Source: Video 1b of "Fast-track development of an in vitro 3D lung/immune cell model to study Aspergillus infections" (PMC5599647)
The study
The authors grow primary normal human bronchial epithelial (NHBE) and small airway epithelial cells on porous Transwell inserts at an air-liquid interface (ALI), either with medium pumped through the chamber (perfused) or without flow (static), and compare how the epithelia differentiate. They later add immune cells and the fungus Aspergillus fumigatus; neither is described as part of this movie.

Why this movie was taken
It is the static half of a perfused/static pair (Video 1a is perfused). Live NHBE cells grown under static ALI conditions, at day 7 in ALI according to the text, were surface-stained with fluorescent wheat germ agglutinin (WGA), which binds glycoproteins of the cell membrane and was used to show cilia. The frames have one panel and one red channel, presumably WGA; the colour is not stated for this file. 28 frames; no clock is printed and the frame interval is not given. Scale bar 10 µm.

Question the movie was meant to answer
What do the surfaces of living NHBE cells grown without perfusion look like, are cilia present, and is there any movement?

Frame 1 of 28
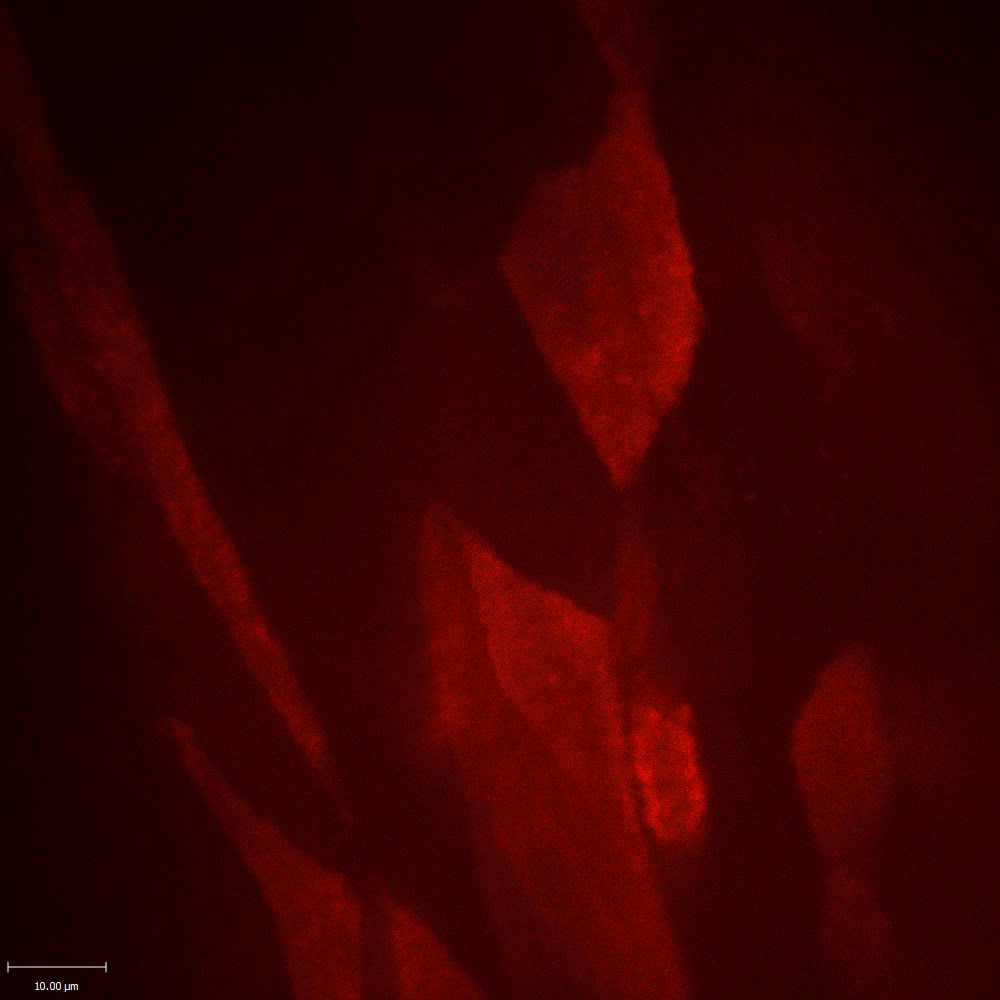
Bronchial epithelium is built from basal progenitors that, once their upper face meets air, stop spreading and differentiate into secretory cells, which release mucins, and multiciliated cells, whose beating cilia carry mucus along. WGA binds sialic acid and N-acetylglucosamine, so it reports the sugar coat of the cell surface, including ciliary membrane and any adherent mucus. Here the culture has matured for about a week without medium flow, and the movie asks whether its surface carries cilia and whether they move. In other ALI cultures, abundant cilia usually take two weeks or more, so day 7 is early.

Most labelled cells look flat and poorly differentiated: they are spindle-shaped or angular, tens of micrometres long and roughly aligned, with a faint, fairly even WGA coat and no clear hair-like projections. They do not form the tight cobblestone of a mature epithelium. The dark areas between them may be gaps, cells with little WGA-binding sugar, or surface outside the focal plane.

One small cell surface, about 7 by 15 µm, differs: its coat is brighter, grainy and ragged-edged. This could be an apical tuft of cilia, but microvilli, surface mucus or a rounded, dying cell would also fit. A single frame cannot show beating; rapid change confined to this patch would favour cilia.

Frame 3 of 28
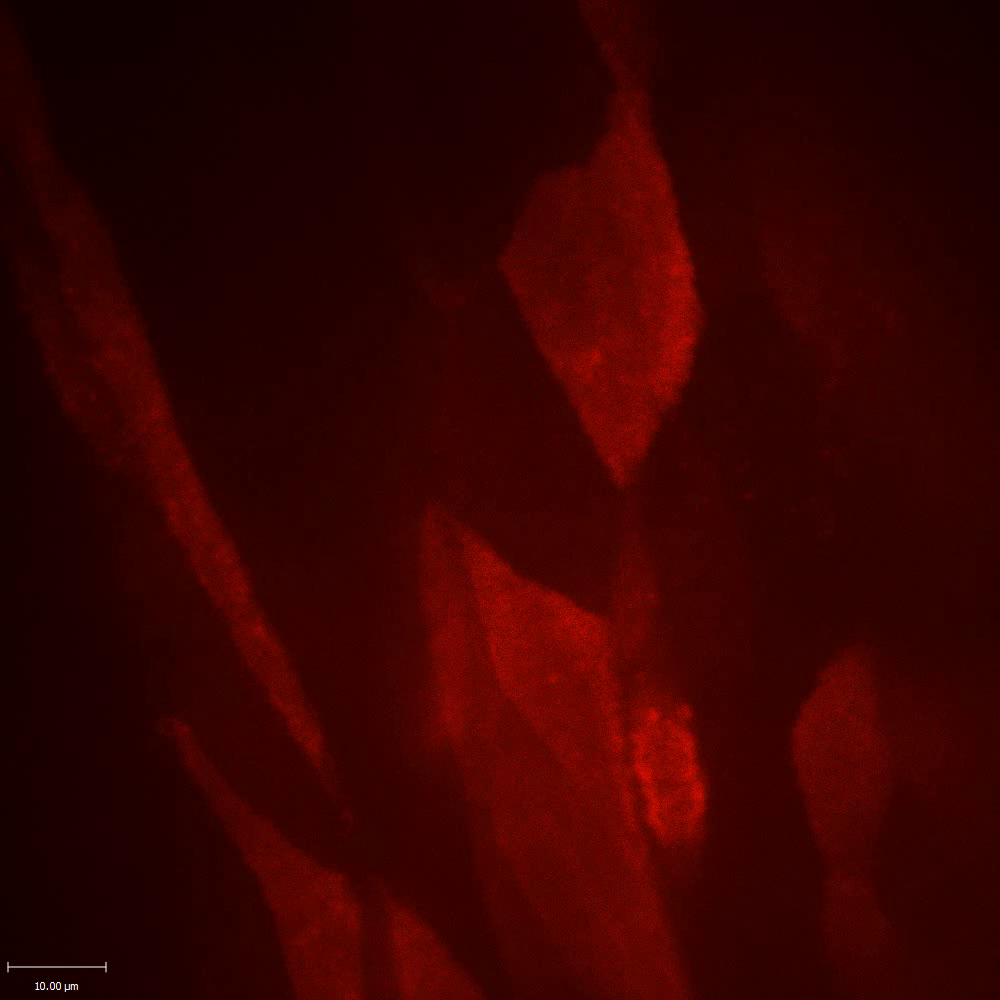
Most of the epithelial surface is at rest over these three frames, but two small patches are already changing. The spindle-shaped and angular cells keep their outlines and contacts, and the WGA-marked specks on them stay put, so no mucus is visibly swept across.

The first changing patch is a faint, narrow cell surface, about 5 by 12 µm, between the tip of the angular cell and the small bright cell. Its WGA texture rearranges from frame to frame about twice as much as that of the flat cells, and a dot about 1 µm wide lights up on its margin in frame 3. The second is a pale strip beside the pointed tip of the large flat cell. Fast change confined to such small areas is what a few beating cilia would give, though rippling membrane or trapped mucus could do the same, and no ciliary shafts are resolved. WGA-stained human tracheal cilia beat at about 12 Hz (PMC7468155), so sampling may be too slow to follow a stroke.

The small bright cell, by contrast, keeps its beaded rim and its upper knobs in place. That weakens the case for a beating tuft there; immotile cilia, microvilli, mucus or small blebs remain possible.

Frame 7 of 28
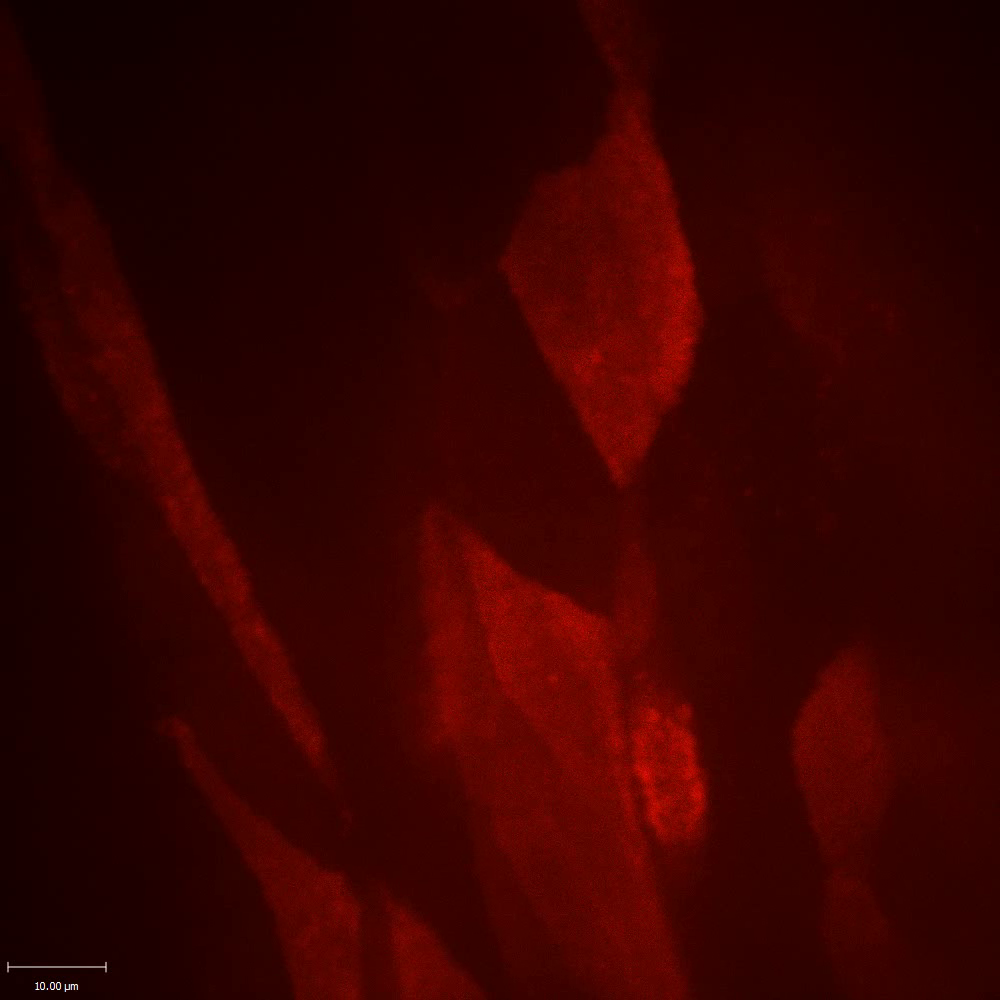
The two active patches keep moving while the cells around them stay still. On the faint narrow surface next to the bright cell, the marginal dot lights up in frame 6 as it did in frame 3 and fades in between, while the lower end of this surface keeps changing outline. The pale strip beside the tip of the large flat cell brightens in frames 4 and 6 and dims in 5 and 7. Such returns hint at a back-and-forth movement, as cilia would make, but two repeats are too few to establish a rhythm.

In the small bright cell, the balance between rim and interior is nearly constant, and the knobs hold their place, so nothing suggests new glycoprotein reaching its membrane or a beat. The knobs are roundish and about 1.2–1.7 µm across, whereas a single airway cilium is known to be about 0.25 µm thick and several micrometres long. They therefore look more like membrane blebs, clustered microvilli or mucus beads, although clumped, immotile cilia seen end-on are not excluded.

The spindle-shaped and angular cells neither migrate nor spread to close the dark areas. A faint speck over one dark area shifts by a micrometre or so without a steady direction, so there is no sign of organised mucus transport.

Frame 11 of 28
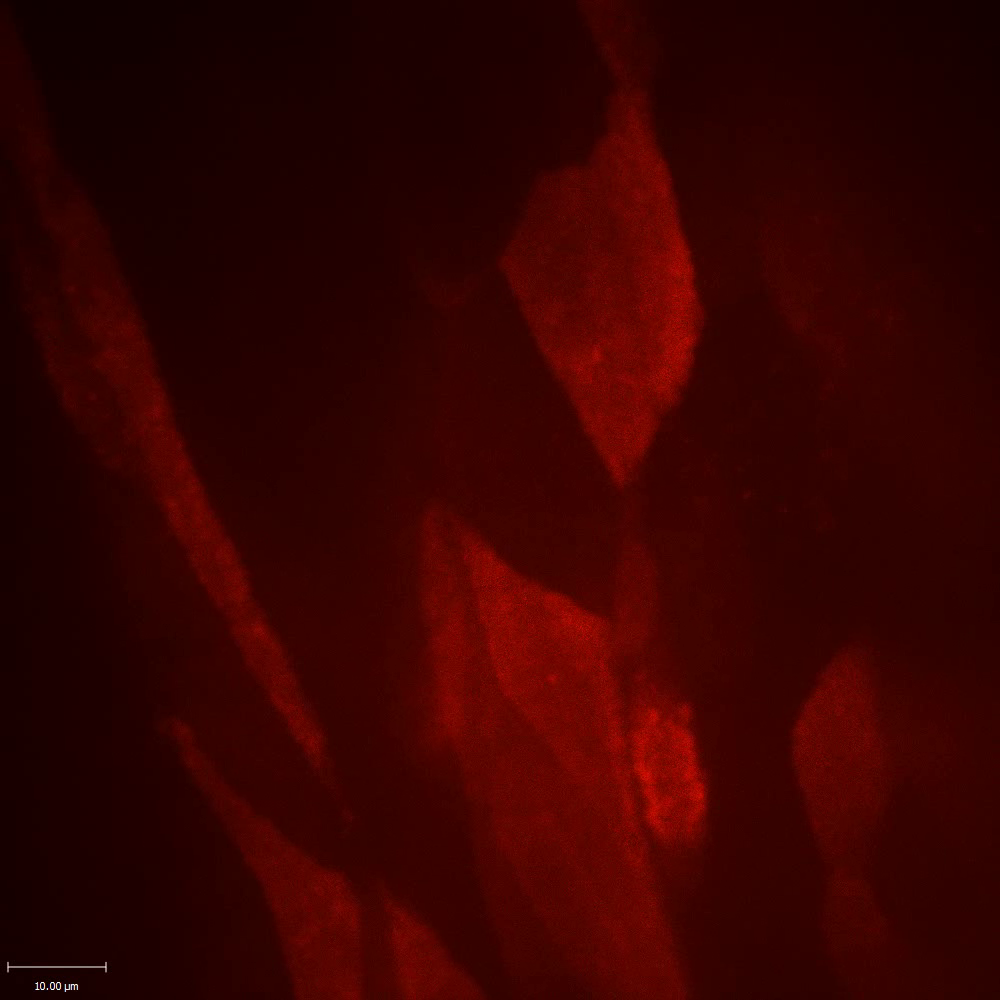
The local activity continues on the same two small surfaces. The dot on the faint narrow surface returns in frame 9, again three frames after its last appearance, and the pale strip beside the large flat cell's tip is bright in frames 8 and 10 and dim in 7, 9 and 11. The patches therefore follow different rhythms, which a focus shift or lamp flicker affecting the whole field would not produce. Small groups of beating cilia are now the most likely cause, although the true beat may be faster than these rhythms if the frames skip strokes.

The spindle-shaped and angular cells keep their margins, and the WGA-marked specks on them stay where they were, so this movement is not visibly carrying mucus. Bronchial cells in other cultures crawl only some tens of micrometres per hour, so if the movie is short, as is likely for a cilia recording, they could be migrating without showing it.

The small bright cell keeps its paired knobs, ragged edge and grainy interior. A coarse coat this stable suggests microvilli, blebs, stuck mucus or immotile cilia, so the cell that looks most like a tuft is not where the movement is.

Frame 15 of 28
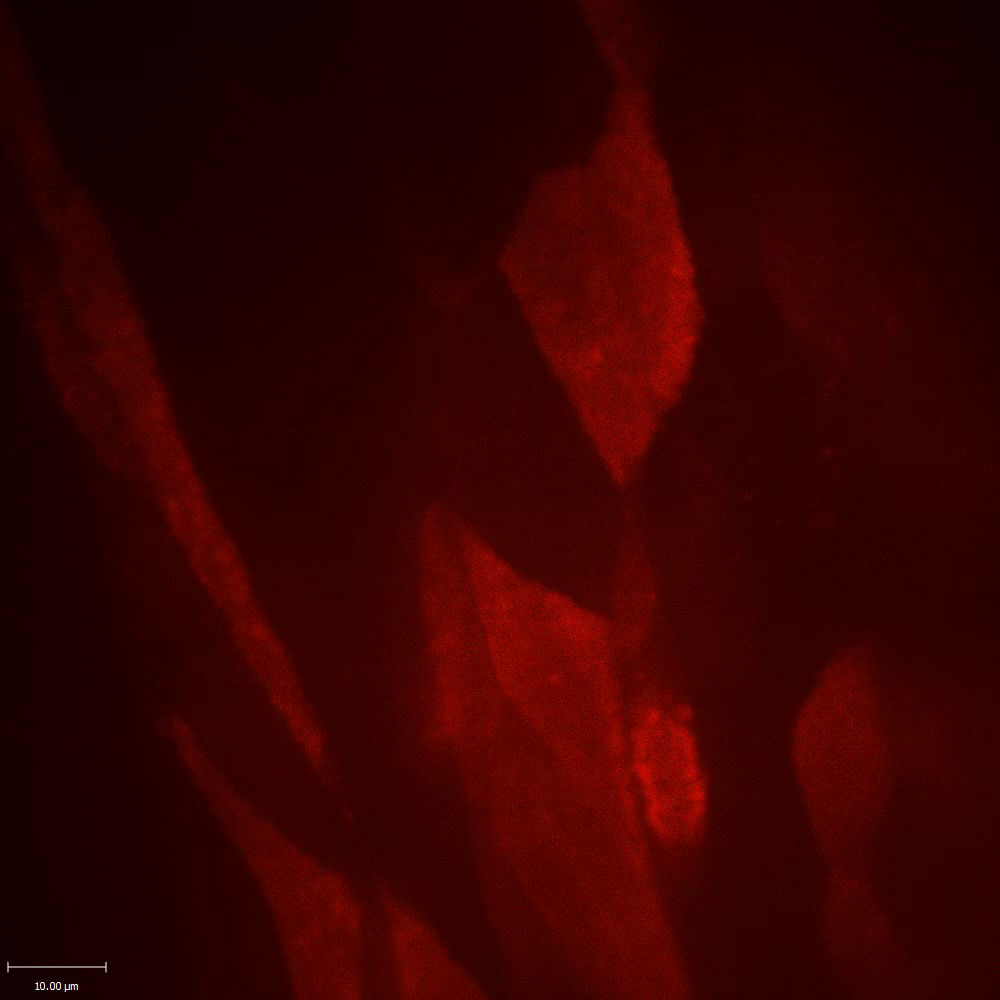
The faint narrow surface and the pale strip keep beating time while the rest of the epithelium stays quiet. The dot on the narrow surface lights up in frames 12 and 15, keeping its three-frame spacing, and the strip is brighter in frames 12 and 14 than in 11, 13 and 15. Repeats this regular fit ciliary beating better than random jitter of membrane or mucus. The areas are tiny, only a few micrometres across, as if few cilia, or few ciliated cells, were active in this field.

The spindle-shaped and angular cells keep their margins, and the WGA-marked speck on the large flat cell is still in place, so nothing shows mucus being swept across it.

In the small bright cell, the rim, the grainy interior and the paired knobs persist without a beat. The knobs also bear on whether this cell is dying. In other cells, active blebs expand and are then retracted over about 1–2 minutes (PMC4632591), yet these neither grow nor withdraw. Unless the movie is very short, that favours static protrusions, stuck mucus or stalled blebs over active blebbing; immotile cilia are still not excluded.

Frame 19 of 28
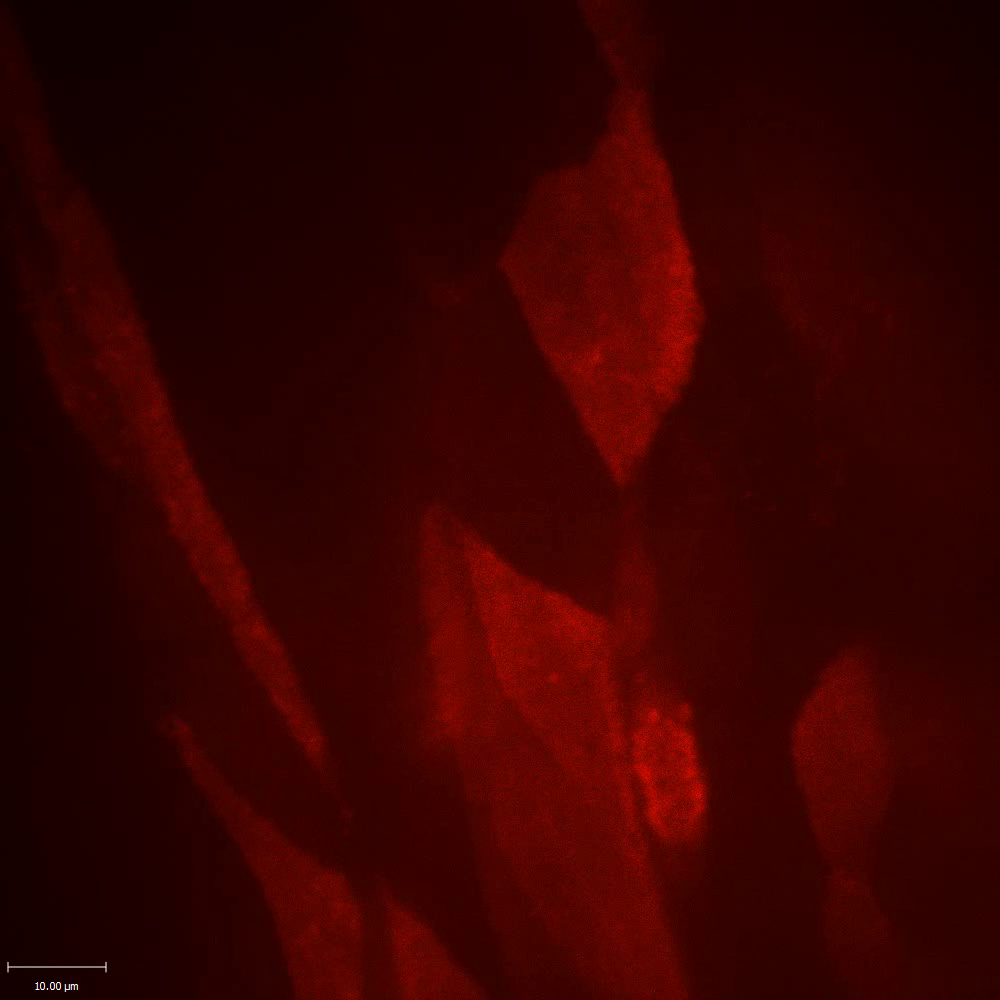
The two active patches go on moving in an otherwise still epithelium. The dot on the faint narrow surface appears again in frame 18, and the pale strip beside the large flat cell's tip rises in frame 18 and falls in frames 17 and 19. Part of the strip's border with the large flat cell is calmer than before, so the movement may vary along the patch. The small bright cell keeps its paired knobs and ragged rim, with no sign of a beat.

The spindle-shaped and angular cells hold their margins, and the WGA-marked speck on the large flat cell has not been carried off. Local movement without transport would be expected if only scattered cilia beat, because clearing mucus needs many ciliated cells working together.

The label's own behaviour adds a point about membrane traffic. In other living cells, surface-bound WGA is often taken up by endocytosis over minutes, producing bright internal spots. No such spots visibly accumulate in the flat cells, so either uptake is slow or the movie is short. A short movie would also hide migration and slow blebbing, so stillness of the flat cells says little about whether they are healthy.

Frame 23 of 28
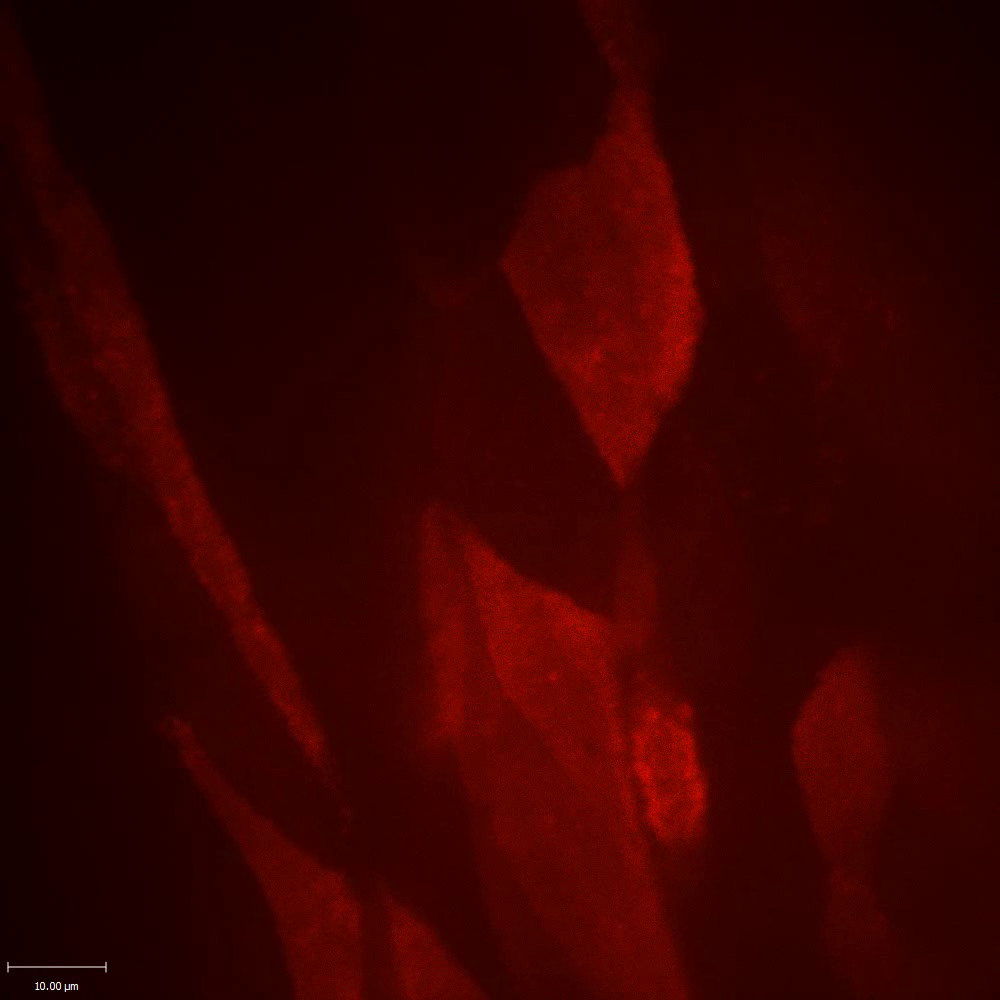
The faint narrow surface is the most clearly active part of the epithelium here. Its lower end narrows and dims in frame 20, brightens on the side touching the large flat cell in frame 21, and rearranges again by frame 23; its marginal dot returns in frame 21. The pale strip brightens in frames 20 and 22 and dims between. This suggests several moving elements on the narrow surface, not one swinging object, as a small ciliary tuft seen slightly out of focus would give. The shafts are not resolved, so this remains an inference from the motion.

The spindle-shaped and angular cells keep their margins and contacts, and the WGA-marked speck on the large flat cell is not carried away.

In the small bright cell, the paired knobs keep their spacing and their place on the rim to within about 0.2 µm, whereas a faint speck over a dark area jiggles by a micrometre or more. The knobs are therefore probably anchored: fixed membrane protrusions, clustered microvilli or firmly stuck mucus. Stiff, immotile cilia could stay equally still. The movie cannot show by itself whether the lack of perfusion limits ciliary activity; that needs the perfused partner.

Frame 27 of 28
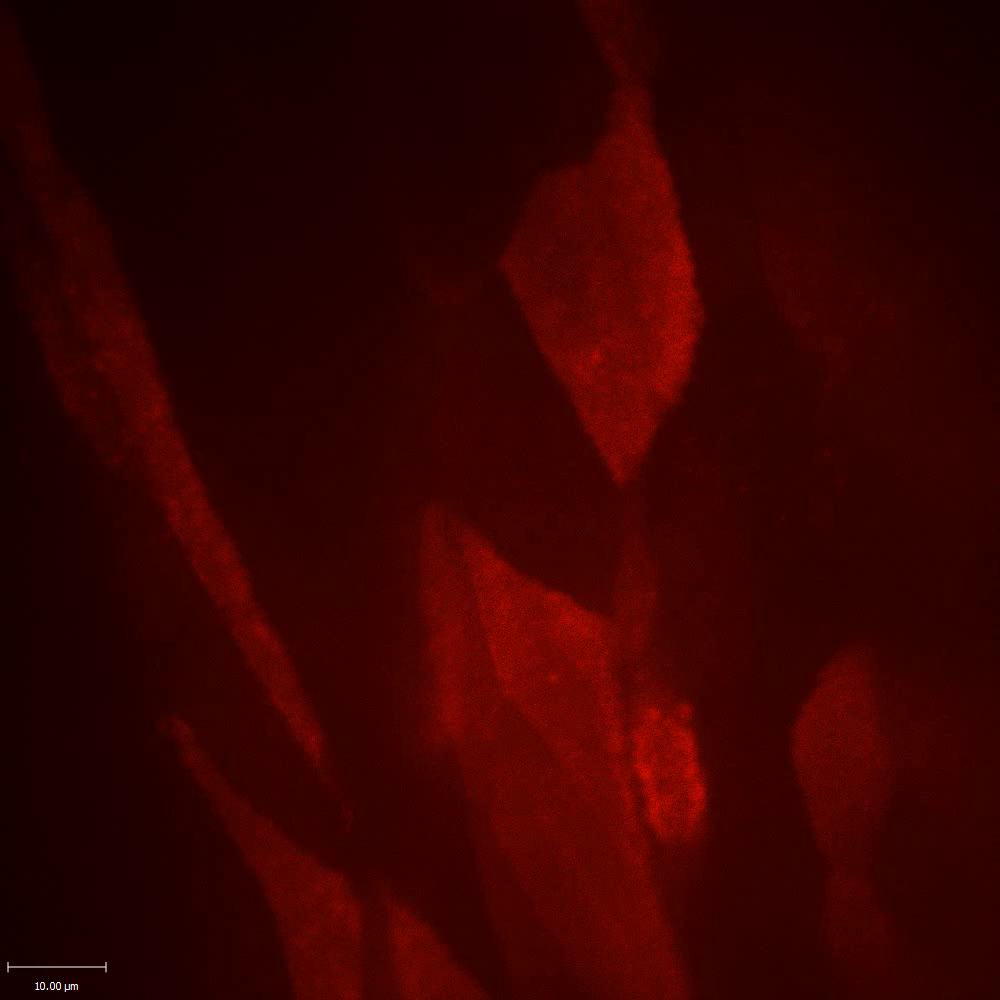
The two local movements persist to this point. The dot on the faint narrow surface returns in frames 24 and 27, so it has appeared on a three-frame rhythm since frame 3. The pale strip beside the large flat cell's tip still brightens and dims in alternate frames. Rhythms that last this long on surfaces a few micrometres wide, beside flat cells that do not fluctuate, make beating cilia the best explanation, although individual cilia cannot be seen. The frame spacing is unknown and strokes may be skipped, so the rhythm does not give the beat frequency.

The flat cells hold their margins, the WGA-marked speck on the large one stays in place, and nothing is visibly carried across them. The small bright cell does not change visibly; its knobs and grains look as they did before.

The spindle and angular shapes and smooth WGA coat probably belong to poorly differentiated basal-like cells, which would fit an early culture with only scattered ciliated cells, but shape and WGA alone cannot establish cell identity. The knobbly cell could be starting to differentiate or be rounding up in poor health. Cilia standing above the focal plane, or on cells in the dark areas, could have been missed.

